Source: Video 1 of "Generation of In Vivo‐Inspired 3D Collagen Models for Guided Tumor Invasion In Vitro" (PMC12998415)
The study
The authors give protocols for collagen gel models with built-in gaps or tunnels, used to study how the shape of the surrounding matrix affects tumor cell movement. In the track model, a multiphoton laser burns straight, collagen-free tunnels into a polymerized collagen gel, starting at the border between collagen and medium. A cell suspension is then added onto the collagen.

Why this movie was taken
It is an example of the track model at two track sizes. The cells are human HT1080 fibrosarcoma cells. The collagen was pretreated with GM6001, an inhibitor of matrix metalloproteinases (MMPs). Top panel: tracks made with a 2 µm laser width setting. Bottom panel: 20 µm setting. Tracks are about 800 µm long. Red is H2B-eGFP, a nuclear marker; brightfield (grey) shows cell bodies and tracks. One frame every 4 min for about 19 h; the clock reads h:min. No scale bar.

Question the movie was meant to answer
How do the cells behave at and in tracks of the two widths over time, in position, shape and movement?

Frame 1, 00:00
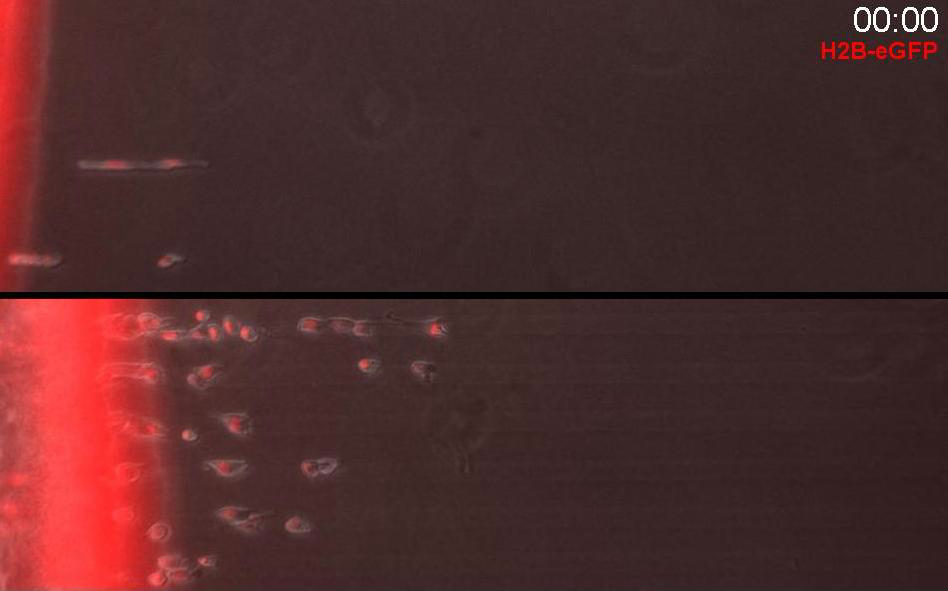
HT1080 fibrosarcoma cells usually invade collagen by combining two abilities: cutting fibrils with membrane-anchored MMPs such as MT1-MMP, and squeezing through gaps by actomyosin contraction. GM6001 should block most of the cutting, so where a cell can go depends largely on existing space and on how far its body, and especially its stiff nucleus, can deform. The laser tracks supply that space. The narrow ones should force the nucleus to squeeze or the elastic collagen walls to yield, while the wide ones can admit a cell with little compression.

Invasion has already begun, so this is not the moment of seeding. A dense cell population, probably crowded at the collagen-medium border, gives the broad H2B-eGFP glare that hides individual nuclei there. In the narrow tracks, a few cells lie in single file; two elongated nuclei share one thin, straight strand, probably two cells in tandem, while another cell nearby is still short. In the wide tracks, many more cells have entered, some well ahead of the border. They are rounded or spindle-shaped, with plumper nuclei, and some sit side by side. Cells lie in rows with the collagen between largely empty, consistent with guidance by the tracks. One frame cannot show speed or direction.

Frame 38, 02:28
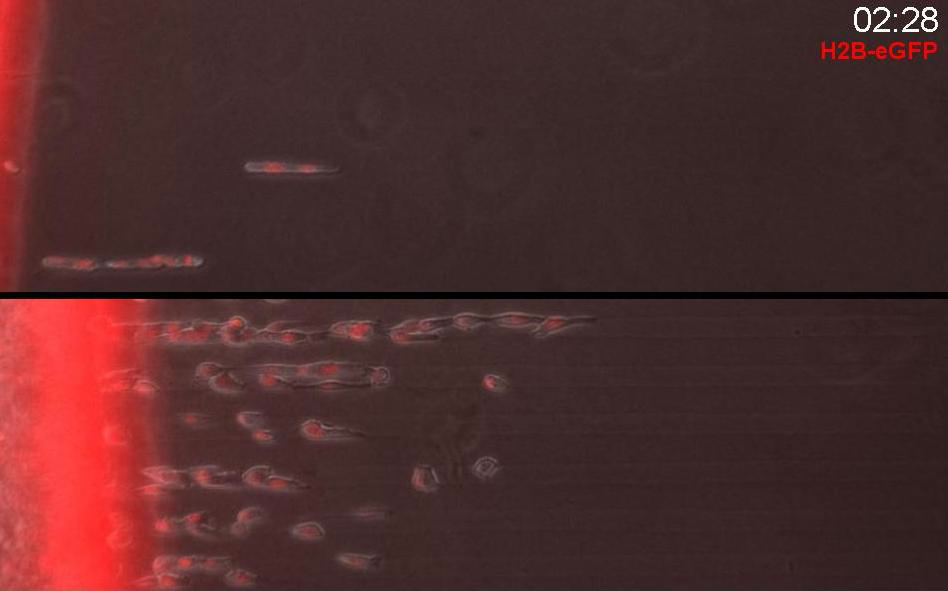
HT1080 cells keep moving inward with collagen cutting presumably still blocked, so existing space and contractility probably carry them. In one narrow track, the tandem pair advances steadily into the gel. Its rear gains on its front, so the pair shortens and its nuclei draw closer, consistent with actomyosin contraction of the trailing end. In the other, the short cell barely moves while followers stretch in from the border, reach it by about 01:40 and then compact into a single-file train that leaves the border. With no room to overtake, a slow leader probably holds back those behind, although adhesion between cells could also matter.

The wide tracks keep recruiting cells, which travel singly or as loose, partly side-by-side strands. In the most crowded one, the leaders hardly advance at first, then elongate and move far ahead. That front advances about as far as the narrow-track pair, so confinement has limited recruitment and passing more than speed itself.

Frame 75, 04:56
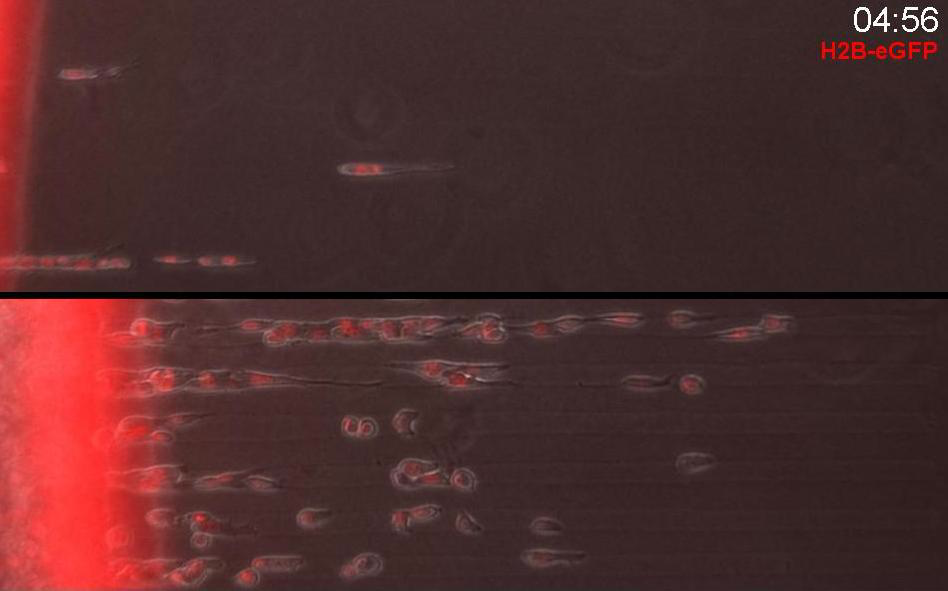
HT1080 cells now separate by speed as well as number, which revises my earlier reading that confinement hardly affected speed. The leading cells of several wide tracks advance almost twice as far as the narrow-track pair. Wide tracks also leave room to change direction or position: a cell at a strand's rear appears to fall back toward the border, and between about 04:00 and 04:40 a follower slips past a cell that is rounding up for mitosis.

That cell aligns its condensed chromatin across the track by 04:32 and becomes two round daughters by 04:56. The narrow-track pair divides as well: the chromatin of its front nucleus forms a narrow plate across the tunnel by 04:28 and separates along the tunnel at 04:44, without the cell rounding up. In other work HT1080 cells in 12 µm channels also divide while elongated (PMC4872764). Tight confinement therefore does not block mitosis, and cell numbers rise by proliferation as well as entry.

In another narrow track, a small body without visible H2B, probably a cell fragment, enters first and rounds up by 03:36; a nucleated newcomer reaches it by about 04:24. The stalled train refills from the border behind a nearly stationary leader, which stretches forward only after 04:32, perhaps after finally gaining traction.

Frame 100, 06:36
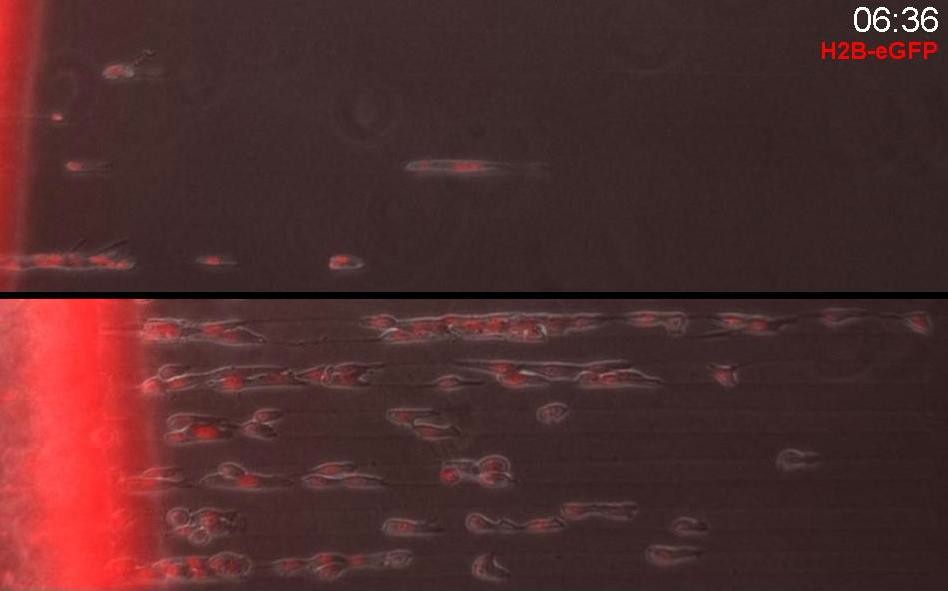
HT1080 cells now narrow the speed gap between track widths. In one narrow track, a leading body with two nuclei breaks away from its follower, which first slips back, and travels more than twice as far, then shortens and thickens by 06:36, probably as its rear contracts. The dividing narrow-track group stretches and now shows three nuclei: by 05:24 a small one has emerged behind the larger nucleus of the undivided cell while another lies ahead, so one daughter apparently slid back past its neighbour even in this tight tunnel. Both fronts advance nearly as far as many wide-track leaders, so the twofold difference I described does not persist. The packed train nearest the border hardly moves and points fine processes obliquely off the track axis, perhaps probing the collagen. Nuclei begin appearing in two more narrow tracks, so entry is delayed rather than absent.

In the wide tracks, the two daughters leave mitotic rounding and become spindle-shaped by 05:44. Near the border a chromatin plate apparently splits along the track at 05:24, and a rounded cell in the most crowded strand probably becomes two by 06:04. Another cell loses its long forward process and catches the group ahead. The most crowded strand advances together, leaving a gap behind; its leader slows after 06:20, possibly near the track's end.

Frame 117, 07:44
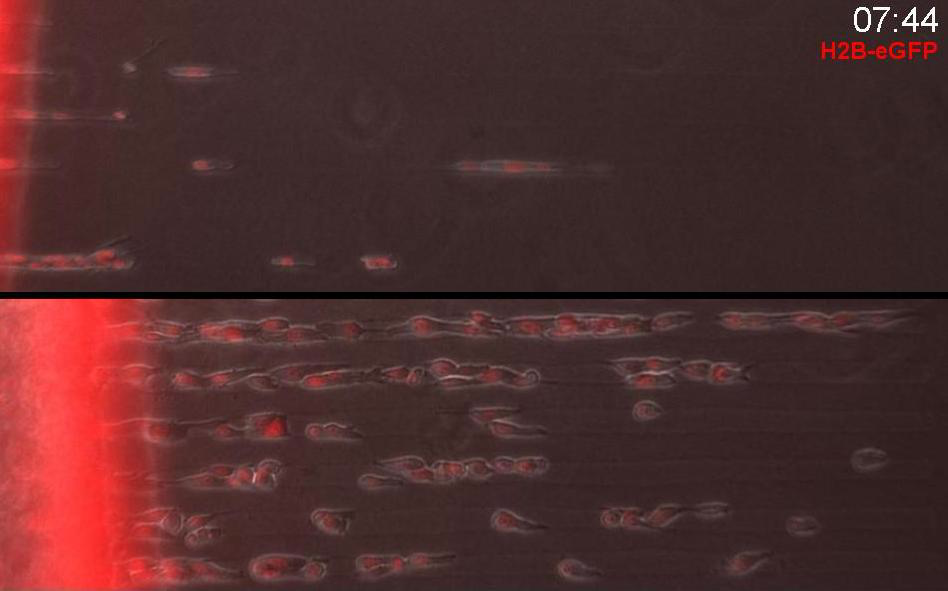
HT1080 cells now change direction where the track is wide. The foremost cell of the most crowded wide track pulls back toward its followers after 06:48, perhaps turning at the track's far end. In the next track the lone leader also retreats, meets the group behind by about 07:00, then advances with it. Followers close the gap I noted in the crowded strand, so recruitment continues. Another cell rounds by 07:00, sets its chromatin across the track by 07:20 and separates into two daughters by 07:32, again along the free axis.

In the narrow tracks, a newcomer travels as far as the faster wide-track singles, so narrowness alone does not dictate speed. Another squeezes past the small H2B-free body ahead of it by about 07:00, leaving that body and an oblique process behind, and follows the tunnel. Its nucleus probably takes the easier path while uncut collagen holds the side branch, and the tunnel wall evidently yields enough to let a small body be passed. The earlier breakaway cells slow and their follower gains. The packed train still barely moves, while two other tracks gain cells from the border.

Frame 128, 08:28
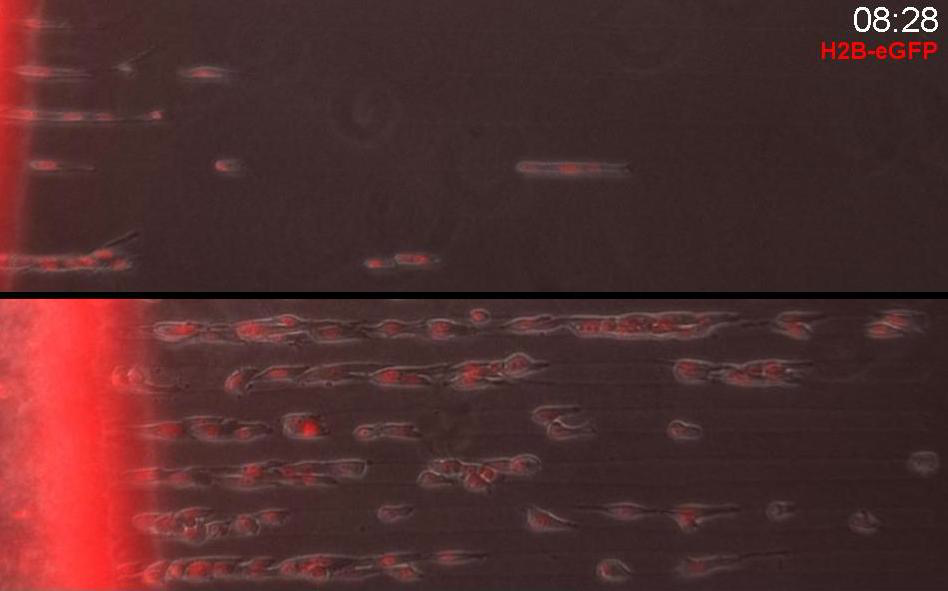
HT1080 cells now show how strongly track width affects their ability to rearrange. In one narrow track the former breakaway unit tilts and nearly stalls, and its follower, covering over twice the distance, reaches it by about 08:12. The two units do not change order and then travel in tandem. The far group that divided earlier advances mostly from behind: its rear moves two to three times as far as its front, consistent with actomyosin contraction. The packed train still barely moves, but single cells enter two other narrow tracks. In another, a small H2B-bright spot travels well ahead of the nearest nucleus on a thin strand. It entered before that nucleus appeared, so it is probably not pushed from behind; a small cell, or a fragment carried at the tip of a leading process, fits better.

In the wide tracks, one cell leaves the rear of a cluster, slides back and joins the group behind. Another cell's body retreats while its long process still points inward, probably a polarity reversal under way. One loose strand disperses into singles. The foremost cells of the most crowded track hardly advance and the strand behind gains on them, while a lone cell in another track reaches nearly the same depth by 08:28, strengthening the idea that this is where the tracks end.

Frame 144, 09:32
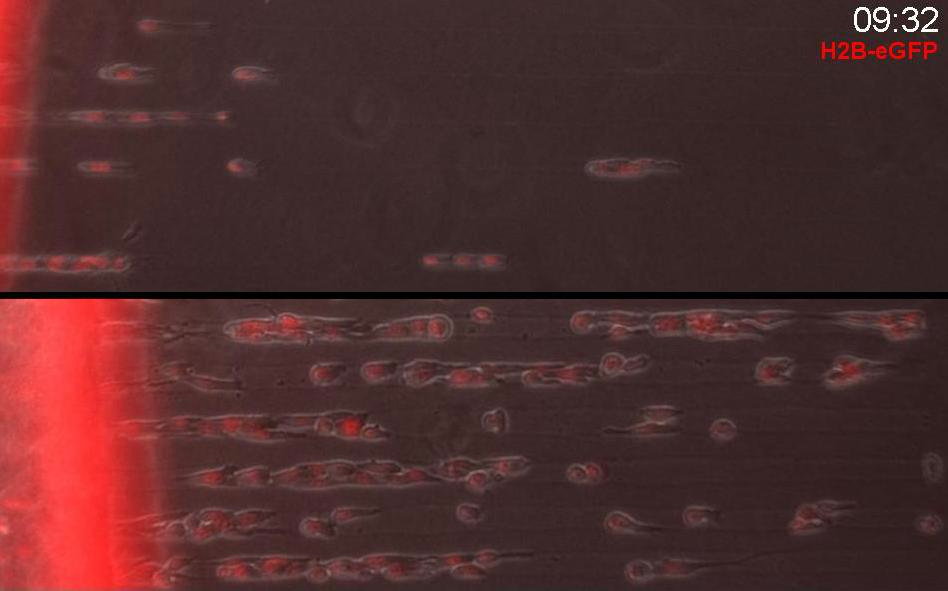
HT1080 cells in the narrow tracks keep choosing the open path over uncut collagen. A cell just behind the packed train's tip abandons its oblique process between 09:00 and 09:12, leaving a remnant as its body realigns with the tunnel, yet the train's front stays put. Traction spent on the side branch therefore cannot alone explain the stall. In the tandem I counted as two cells, three H2B-labelled nuclei line up by 09:00, so its leader was probably two overlapping cells or one binucleate cell. The strand led by the small H2B spot advances steadily, while a cell in the next track nearly stalls and its follower gains.

In the wide tracks, groups repeatedly split and merge. The most crowded strand breaks in two, and a cell at the break rounds up from about 08:48 and shows its chromatin as a bar across the track from about 09:08, a likely metaphase plate. At the far end a cell joins the foremost group, whose tip does not advance, strengthening the track-end reading. Elsewhere, two small adjacent bodies, each with H2B, leave a cluster together and lie side by side by 09:32. They may be daughters, but I see no chromatin plate beforehand.

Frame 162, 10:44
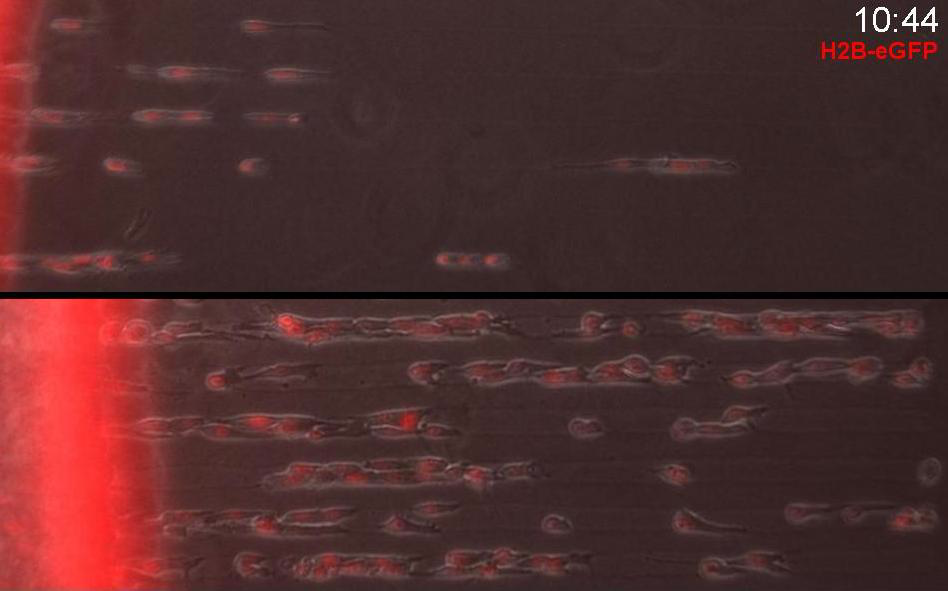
HT1080 cells now fill the far ends of several wide tracks, where leaders in four tracks stop at about the same depth while followers close up behind in the more crowded ones. This common limit, with no cell body advancing into the collagen beyond, strongly supports the track-end reading and fits MMP-inhibited cells being unable to open new paths. The rounded cell in the most crowded track divides: its chromatin separates by 09:36 and a bright cleft splits it into two by 09:40. Farther back, one strand compacts as its rear advances much more than its front, and another splits in two by about 10:20. The two small adjacent bodies from 09:32 move on together. A cell with bright H2B shows a bar across its track around 10:20, possibly a metaphase plate, but no daughters appear.

In the narrow tracks, the packed train finally yields: after about 10:20 its leader sends a thin process along the tunnel and a nucleus follows. The three-nucleus tandem nearly stalls, whereas the rear cell of the far group falls behind from about 10:12 while two nuclei move on ahead of it. The spot-led strand breaks into segments, and a follower squeezes past the stationary H2B-free body by about 10:20, the second cell to do so.

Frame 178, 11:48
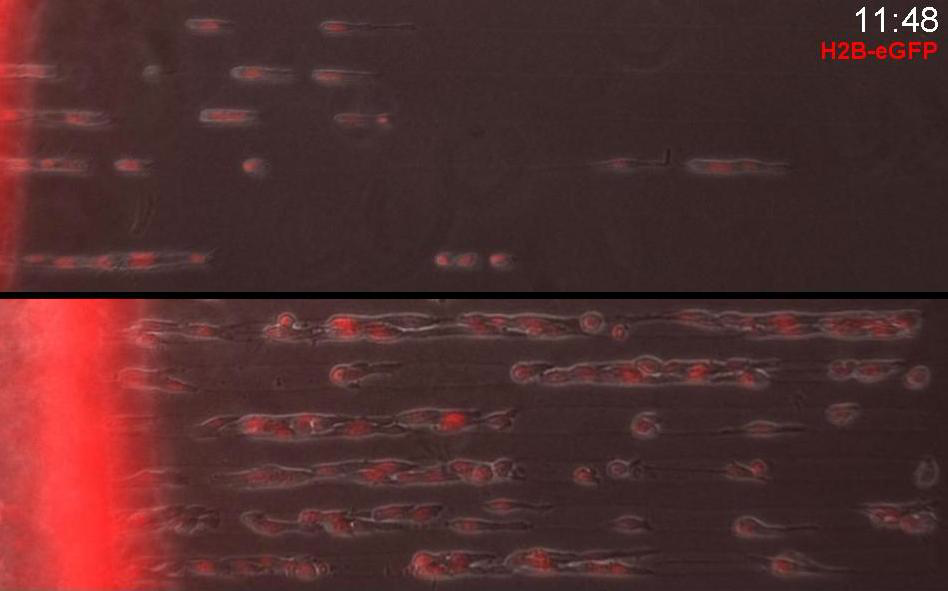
HT1080 cells in the narrow tracks now loosen from the front, as expected if each cell can move only once the one ahead clears the tunnel. The packed train spreads into a spaced row of nuclei behind its advancing leader. In the stalled tandem, the rear and front nuclei stay in place while the middle one moves back from the front body to the rear body between about 10:44 and 11:16, favouring three cells over a binucleate one. The far group breaks fully apart: two nuclei move on in front while the rear cell hardly advances, its forward process still stretched after them. In two tracks near the border the followers gain on their leaders, while in another the spot-led segment draws ahead.

In the wide tracks, cells bunch up at the far ends of two tracks, the rear catching up while the front stays put, further support for a dead end that MMP-inhibited cells cannot extend. One mid-track strand sheds cells from its front as its rear spreads back. The cell with bright H2B migrates on undivided, so the bar at 10:20 was probably not a metaphase plate.

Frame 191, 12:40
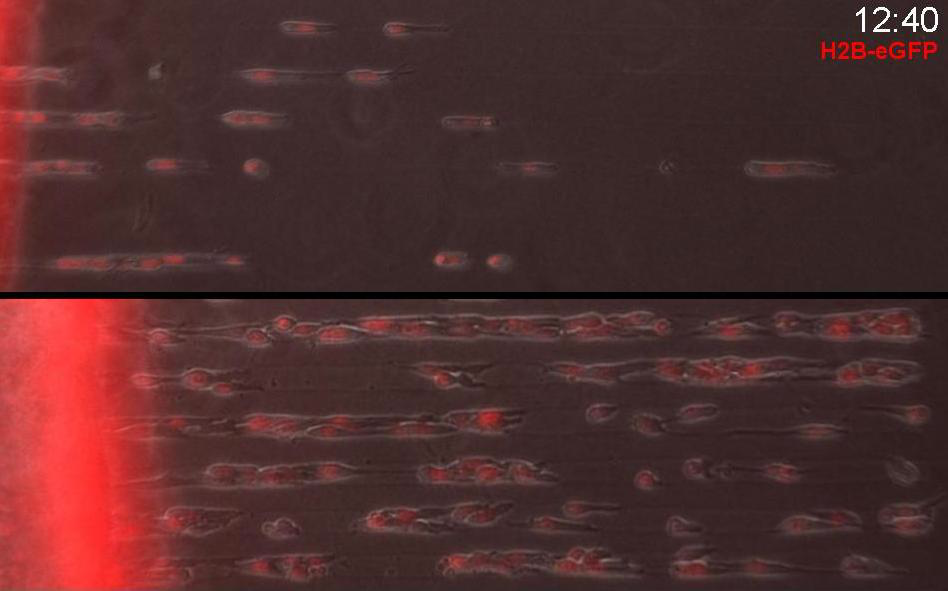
HT1080 cells can make long reversals even in a narrow track. The rear cell of the separated far group gives up its forward process after 11:56, leaves a small remnant, and travels steadily back toward the border while its former partners keep advancing. In so tight a tunnel it probably swaps front and rear polarity rather than turning its body. The spot-led segment is the fastest narrow-track unit and shortens, and another follower nearly catches its leader. The packed train now moves inward at both ends. The three nuclei ahead of it hold their place, with the middle one still against the rear one.

In the wide tracks, one strand sheds a front cell by 12:16, another splits in two, and a third compacts mainly from its rear. Followers pile up behind fixed leaders at the far ends; the collagen beyond remains without cell bodies.

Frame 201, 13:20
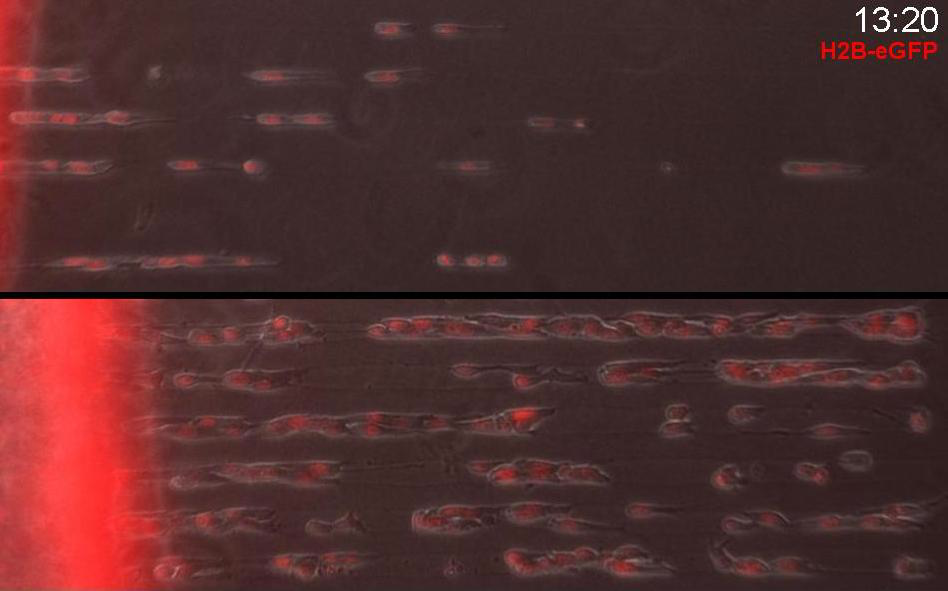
HT1080 cells in narrow tracks continue to queue behind blocked leaders, although blockage is not uniform. In the stalled three-nucleus group both ends stay put, but by 13:08 the middle nucleus has left the rear body, and it then closes up with the front one. Having now moved between both neighbours, it almost certainly belongs to a separate cell. A follower near the border reaches a motionless rounded cell with a thin process and stops short, while the spot-led segment again covers the most ground. The reversed cell keeps heading back as its former partners advance, so its polarity switch has persisted for over an hour.

In the wide tracks, the two most crowded strands break: their front parts run into the far-end groups, which still do not advance, and their rear cells lag. Elsewhere a follower draws alongside the cell ahead by 13:20, a rearrangement that narrow tracks make rare. Another group pulls away from a strand whose leader keeps only a long thin process pointing after it.

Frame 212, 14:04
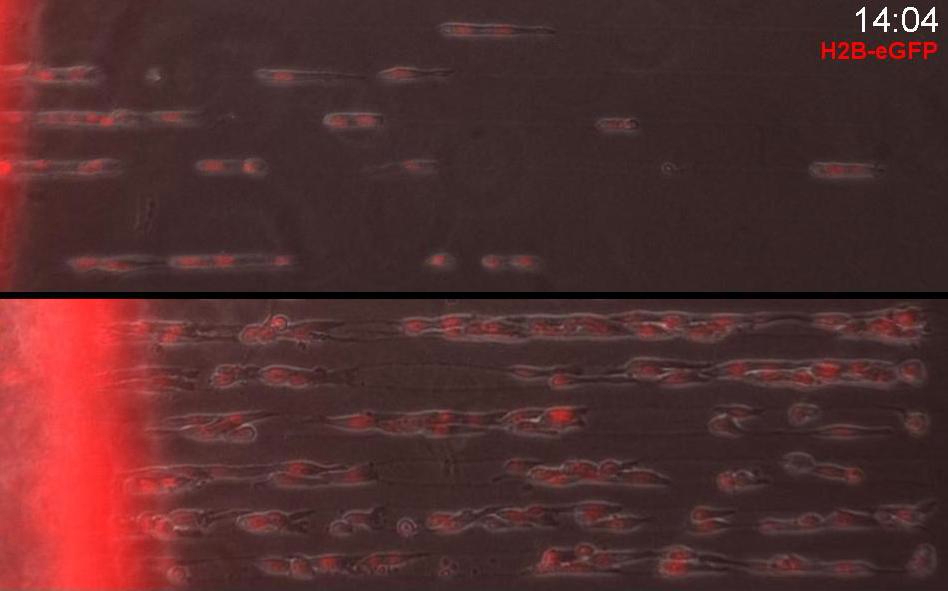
HT1080 cells change order readily where the track is wide. Near the far end of one wide track, a cell with little visible H2B moves toward the border and a labelled unit carrying two H2B masses moves the other way; they overlap around 13:32 and by 14:04 have swapped order. Followers still accumulate behind the fixed far-end groups, and another strand leaves its rear cells behind.

In the narrow tracks no swap is visible now. In one, a follower closes on the leader by about 13:44 and the two continue as one tandem. In another, a follower meets the rounded, motionless cell by about 13:56 and is held there. The stalled three-nucleus group finally yields: its front two nuclei advance together, leaving the rear one almost in place by 14:04. The spot-led segment advances until its front stops at about 13:45 and its rear then closes up, while the tandem gains nearly as much, consistent with actomyosin contraction. The reversed cell continues toward the border, its polarity switch now lasting about two hours.

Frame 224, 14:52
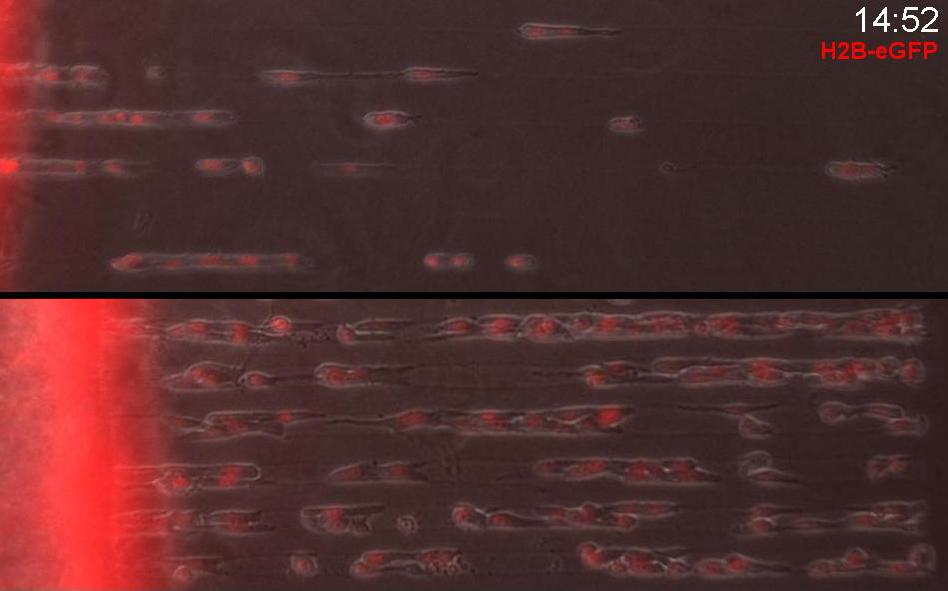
HT1080 cells now show that a narrow-track cell can shuttle between neighbours. In the stalled group of three, the middle cell leaves the front one after about 14:28 and moves back to the rear cell by 14:52. All three are thus almost certainly separate cells, and the release I described at 14:04 did not last. The packed train behind them compacts as its rear gains on its front, consistent with actomyosin contraction. The rounded, motionless cell still holds its follower, and the reversed cell keeps heading toward the border.

In the wide tracks, the pair that apparently swapped order separates: the labelled cell moves toward the far end, while the cell with little H2B falls back and another cell comes alongside it. A strand near the border splits around 14:28, and its rear part withdraws with a blunt end, probably releasing tension or reversing polarity. In the most crowded track, followers close the gap behind the fixed far-end group.

